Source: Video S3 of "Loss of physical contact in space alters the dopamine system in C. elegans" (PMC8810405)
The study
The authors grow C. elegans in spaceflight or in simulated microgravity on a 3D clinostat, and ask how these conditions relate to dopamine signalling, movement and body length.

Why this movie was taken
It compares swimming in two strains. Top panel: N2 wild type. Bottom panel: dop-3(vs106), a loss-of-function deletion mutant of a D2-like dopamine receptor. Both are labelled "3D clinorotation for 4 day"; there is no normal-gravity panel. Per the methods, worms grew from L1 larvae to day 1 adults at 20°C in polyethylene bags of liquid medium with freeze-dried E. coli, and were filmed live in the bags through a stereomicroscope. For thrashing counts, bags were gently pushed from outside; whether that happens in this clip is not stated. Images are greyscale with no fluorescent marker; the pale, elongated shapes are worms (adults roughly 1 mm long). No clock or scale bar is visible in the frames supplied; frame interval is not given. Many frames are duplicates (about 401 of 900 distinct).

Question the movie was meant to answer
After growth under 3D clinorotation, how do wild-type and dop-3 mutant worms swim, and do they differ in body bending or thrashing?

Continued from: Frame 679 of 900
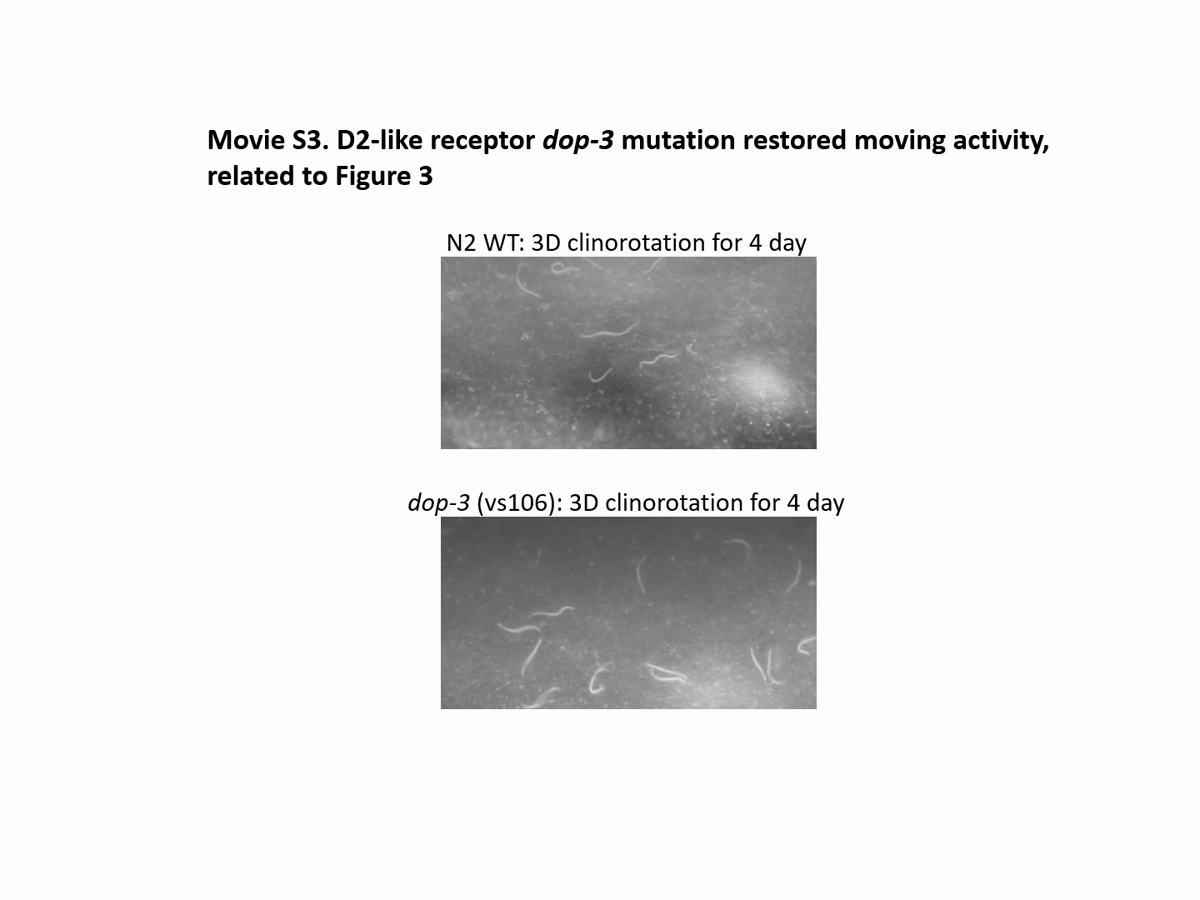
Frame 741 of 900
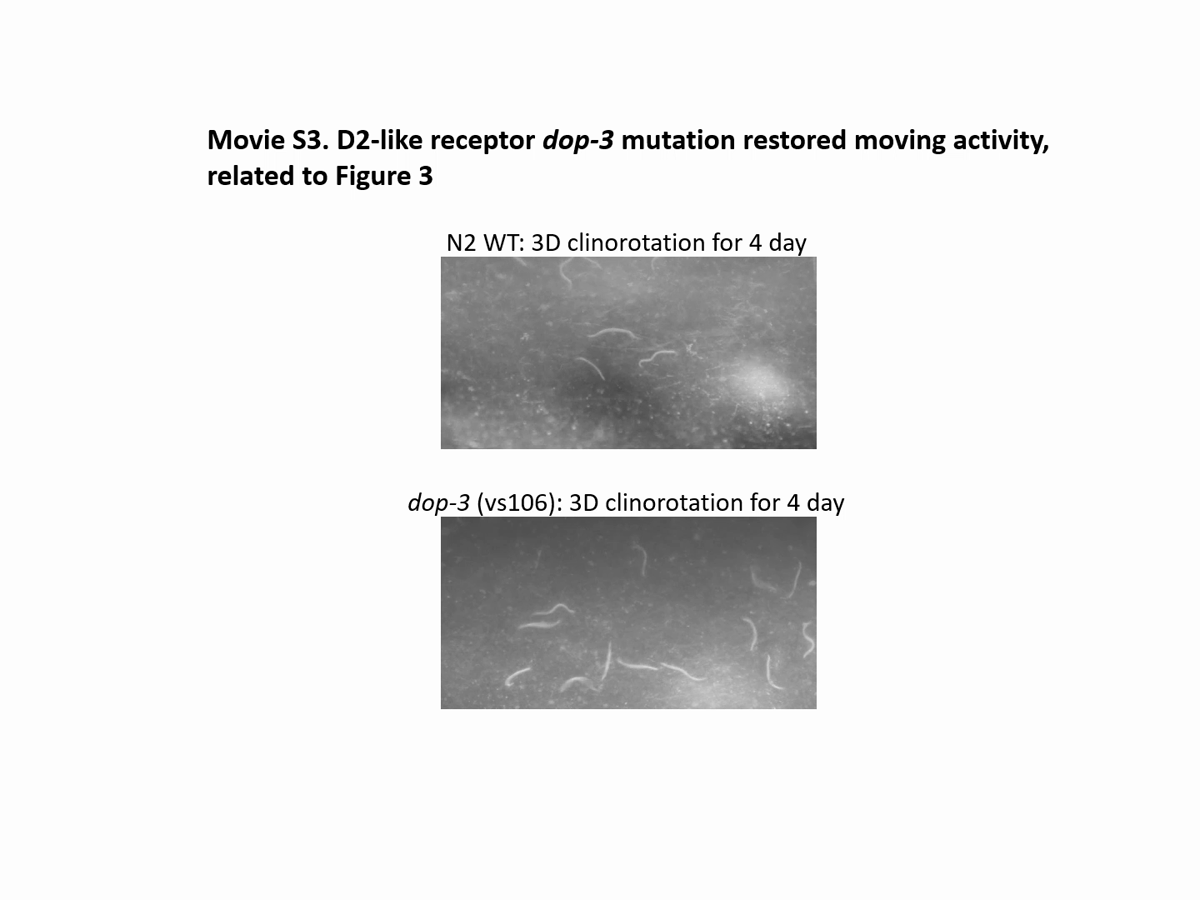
The *dop-3* motor circuits are still driving repeated bends in several animals, while the wild-type worms spend longer in shallow shapes before bending more strongly. The lower-left mutant goes from straight to S, straightens, arches, straightens and arches again. The lower-middle one opens from its ring, curls back into a C, hooks and straightens, and the small upper one hooks, straightens, hooks again and opens.

The upper long wild-type worm stays nearly flat through the middle of the interval, then hooks one end and arches. Its lower neighbour holds a U-like bend, tightens into a J, then reverses. The wavy wild-type worm finally reshapes into a hooked arch but hardly advances, which further weakens a fixed-rigidity explanation. A worm needs a travelling bend, not just a wavy body, to push itself along, so its wave is probably weak or poorly propagated.

One wavy left-hand mutant also changes little, so losing DOP-3 probably raises the likelihood of vigorous drive without guaranteeing it.

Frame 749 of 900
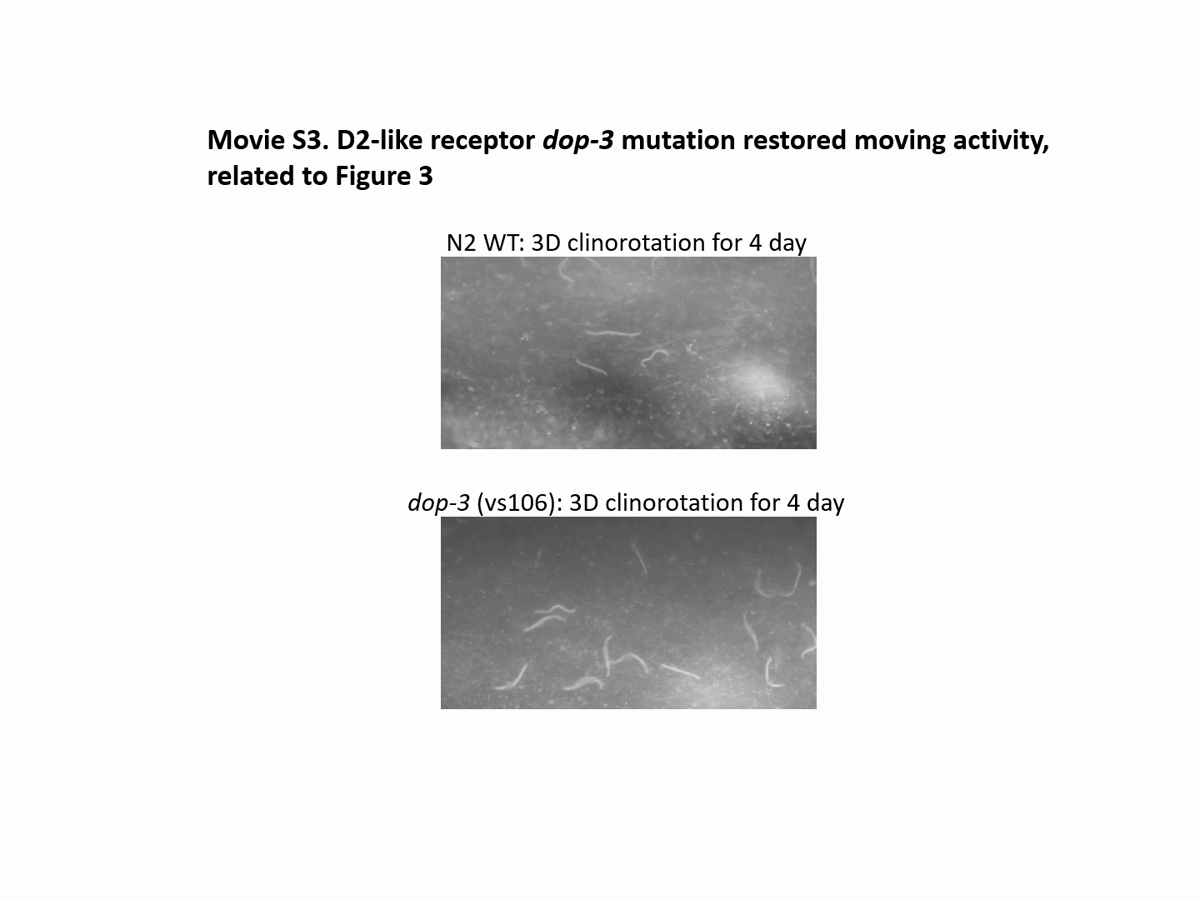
The *dop-3* motor circuits can hand contraction from one side of the body to the other and back within these eight frames. The lower-middle mutant goes from arch to U and returns to an arch, close to a full cycle. The lower of the left-hand pair passes from nearly flat to a U to a raised bend, and the lower-left one unrolls its hook through an S into an opposite curve.

The wild-type worms cover less of a cycle: the upper long one only relaxes from arch to straight, and its lower neighbour tightens an arch on the same side before straightening. This supports faster alternation in some mutants, probably from relieved inhibition of motor output, unless the panels play at different speeds. The wavy mutant and wavy wild-type worm change little even from one frame to the next, so their steadiness is real rather than a repeated phase of a fast beat, and strong drive is not universal.

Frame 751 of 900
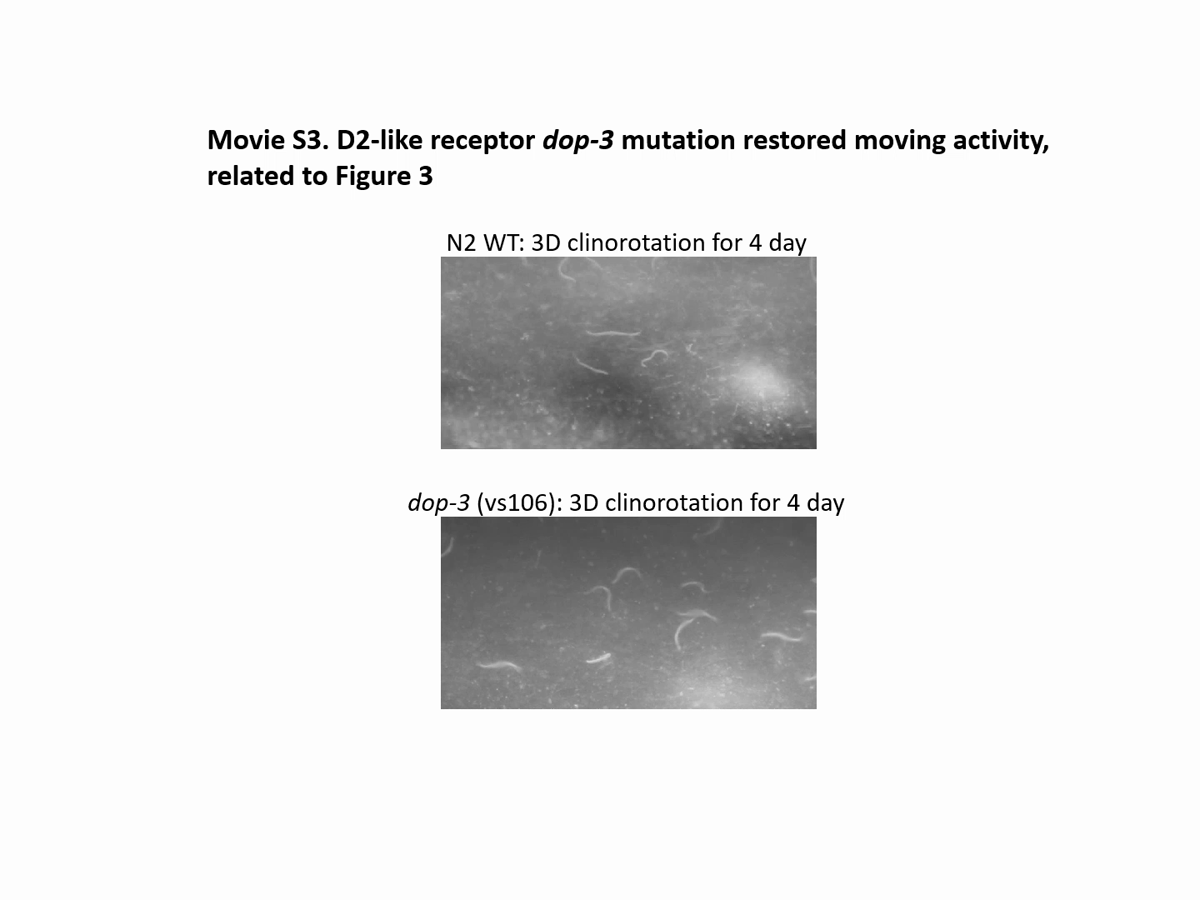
The *dop-3* animals cannot have swum into this arrangement. Within two frames every trackable mutant vanishes from its place, and the worms that appear match frame 1 in number, position and posture, down to the nested pair in the centre and the bright folded worm below. The mutant footage has therefore restarted from its beginning, and the jump says nothing about motor drive. The mutants shown from here repeat behaviour already described and are not new evidence for relieved DOP-3 inhibition.

The wild-type worms do not jump: the long worm stays almost flat, its lower neighbour stays shallowly curved, and the wavy one keeps its hooked arch. Two frames are too short to call this quiescence.

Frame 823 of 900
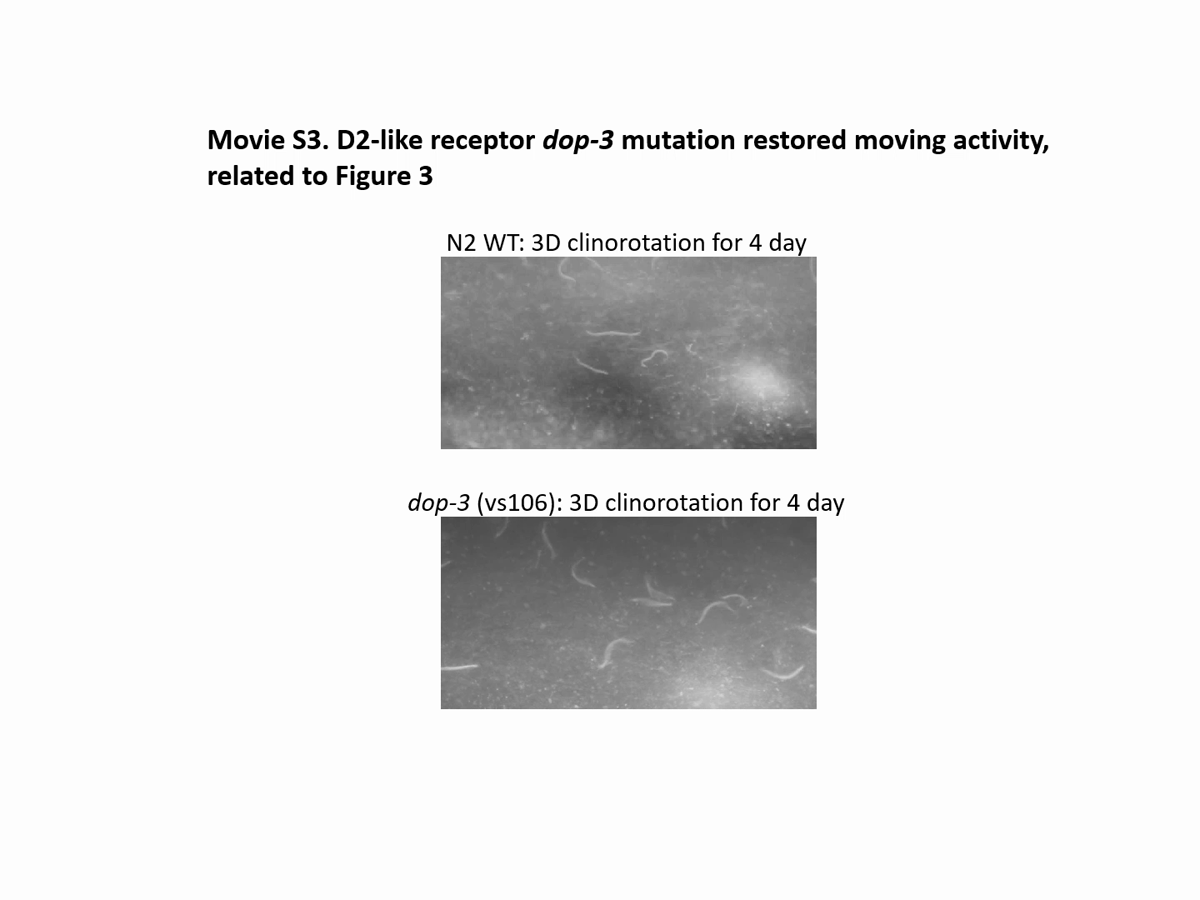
No new swimming is shown in either strain over this interval. Every wild-type worm has held exactly the same posture since frame 751, and even the suspended particles stay put. Quiescence would not still particles or stop all animals at once, so this is a held last frame, not behaviour.

The *dop-3* motor circuits are seen passing contraction between body sides, but this is the opening of the mutant footage, frames 1 to about 73, shown again. As before, the lower-left mutant alternates between arch and shallow U and ends nearly straight, about a body length farther out, while the lower-central one folds, straightens and forms a hooked S and shifts slightly the other way. These opposed paths favour propulsion by travelling bends over bulk flow. The crossing central pair separates, so its T shape was overlap. The interval adds neither new mutant animals nor any comparison between strains.

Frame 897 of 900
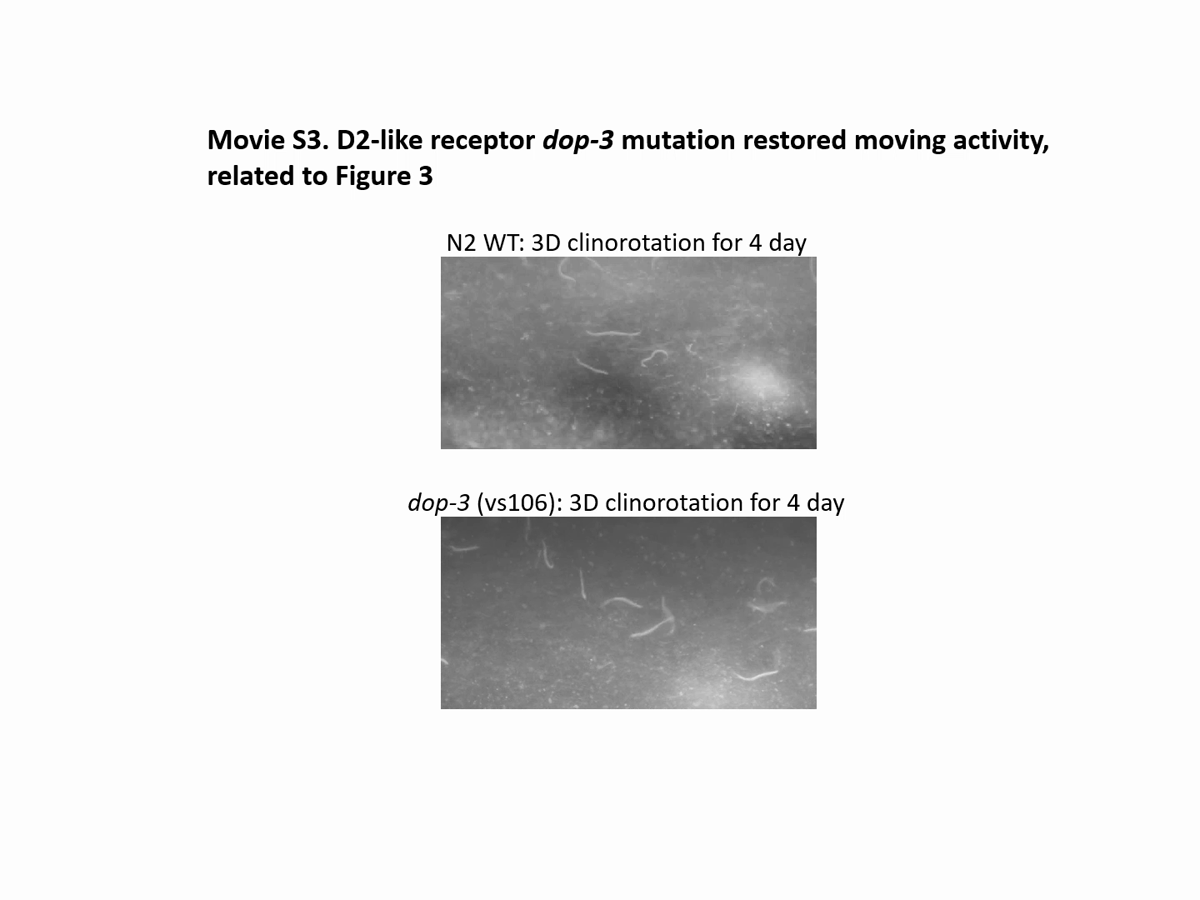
The *dop-3* motor circuits appear to drive bends to the end of the clip, but these frames replay the same mutants seen from about frame 73 to 147. Seen a second time, the small upper-middle mutant goes from a C to an arch, curls into a tight ring, opens through a hooked S and ends straight, all with little net travel. The lower-central mutant bends more gently, yet advances about half a body length or more to reach the upright worm beside it. Strong contraction therefore does not ensure propulsion, which needs bends to travel along the body, although a ring could also be a worm turning in depth.

The wild-type panel remains frozen, so the strains cannot be compared here. Across the footage that plays once, up to frame 749, mutants that can be followed reverse their bends about eight or nine times per 100 frames, against about five in wild type, with wide overlap. That is consistent with relieved inhibition of acetylcholine release. It is not a thrashing rate in time, and without normal-gravity controls it cannot establish that clinorotation reduced wild-type swimming or that losing DOP-3 restored it.

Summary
Swimming worms alternate dorsal and ventral muscle contraction, driven by cholinergic and GABAergic motor neurons. In other work, dopamine acting on DOP-3 through GOA-1 inhibits locomotion, while DOP-1 enhances it (PMC3357403), so *dop-3* loss should lift a brake. From frames 1 to 137, several *dop-3* worms reversed their bends repeatedly, while wild-type output was uneven: one central animal completed a quick U-to-arch beat by frame 21, then held nearly the same shape, while its left neighbour beat steadily. The central worm hooked one end near 129–137, held an S, and began arching again only by about 259, so its circuit had not failed. Through frame 749 both strains mixed active and subdued animals. Mutants that could be followed reversed about 8–9 times per 100 frames (range 1–15), wild-type worms about 5 (range 1–12). At frame 751 the mutant footage restarts from frame 1 and the wild-type panel freezes, so nothing after 749 is new. DOP-3 therefore probably tunes motor drive rather than gating swimming.

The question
The movie answers partly. Both strains swim by alternating body bends after clinorotation, and *dop-3* worms reverse more often. The strains overlap: the left and rightmost wild-type worms reverse as often as many mutants at 61–293, and one wavy mutant barely bends from 411 to 749. Some apparent deep mutant bends were overlapping bodies (449, 505), but the ring held at 613–641 was one worm. Tracks are few, some worms may be counted in more than one track, and playback speed or bag pushing could differ. The companion clip (Video S2), tracked the same way, gives about 5–7 reversals per 100 frames for clinorotated wild type and 9–11 for clinorotated wild type given dopamine, from five tracks or fewer each. Extra dopamine accompanies faster bending there, so a simple "dopamine brakes through DOP-3" account is not enough; the DOP-1 to DOP-3 balance may matter. Without a normal-gravity panel, this movie cannot show that clinorotation slowed wild type or that *dop-3* loss "restored" activity.

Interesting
1. A wild-type worm beat once (frames 9–21), held almost one shape for over 200 frames, then arched again by 259–293, while its neighbours beat steadily. DOP-3 could affect how often worms pause as well as beat rate; minutes-long quiescence is a different state, which high cholinergic signalling promotes (PMC2834598). Confidence: high for the pause, low for DOP-3's role. Test: track individuals for an hour in both gravity conditions, scoring pauses and beat rate separately, with DOP-3 restored in cholinergic or GABAergic neurons.

2. A wavy wild-type worm (459–749) and a wavy mutant (411–747) each stayed nearly in place and reversed only about twice per 100 frames. This could be a weakly propagated wave or a crawl-like state that does not need DOP-3. Confidence: moderate for the posture, low for its cause. Test: fast curvature tracking with motor-neuron or muscle calcium imaging.

3. One mutant curled tightly with little travel while a gently bending one advanced (73–147, replayed at 823–897), and another held a one-ended coil (613–641). Strong contraction and propulsion may be separable, perhaps through proprioceptive coupling. Confidence: low, because worms turn in depth. Test: three-dimensional tracking of wave propagation and speed, including proprioception mutants.

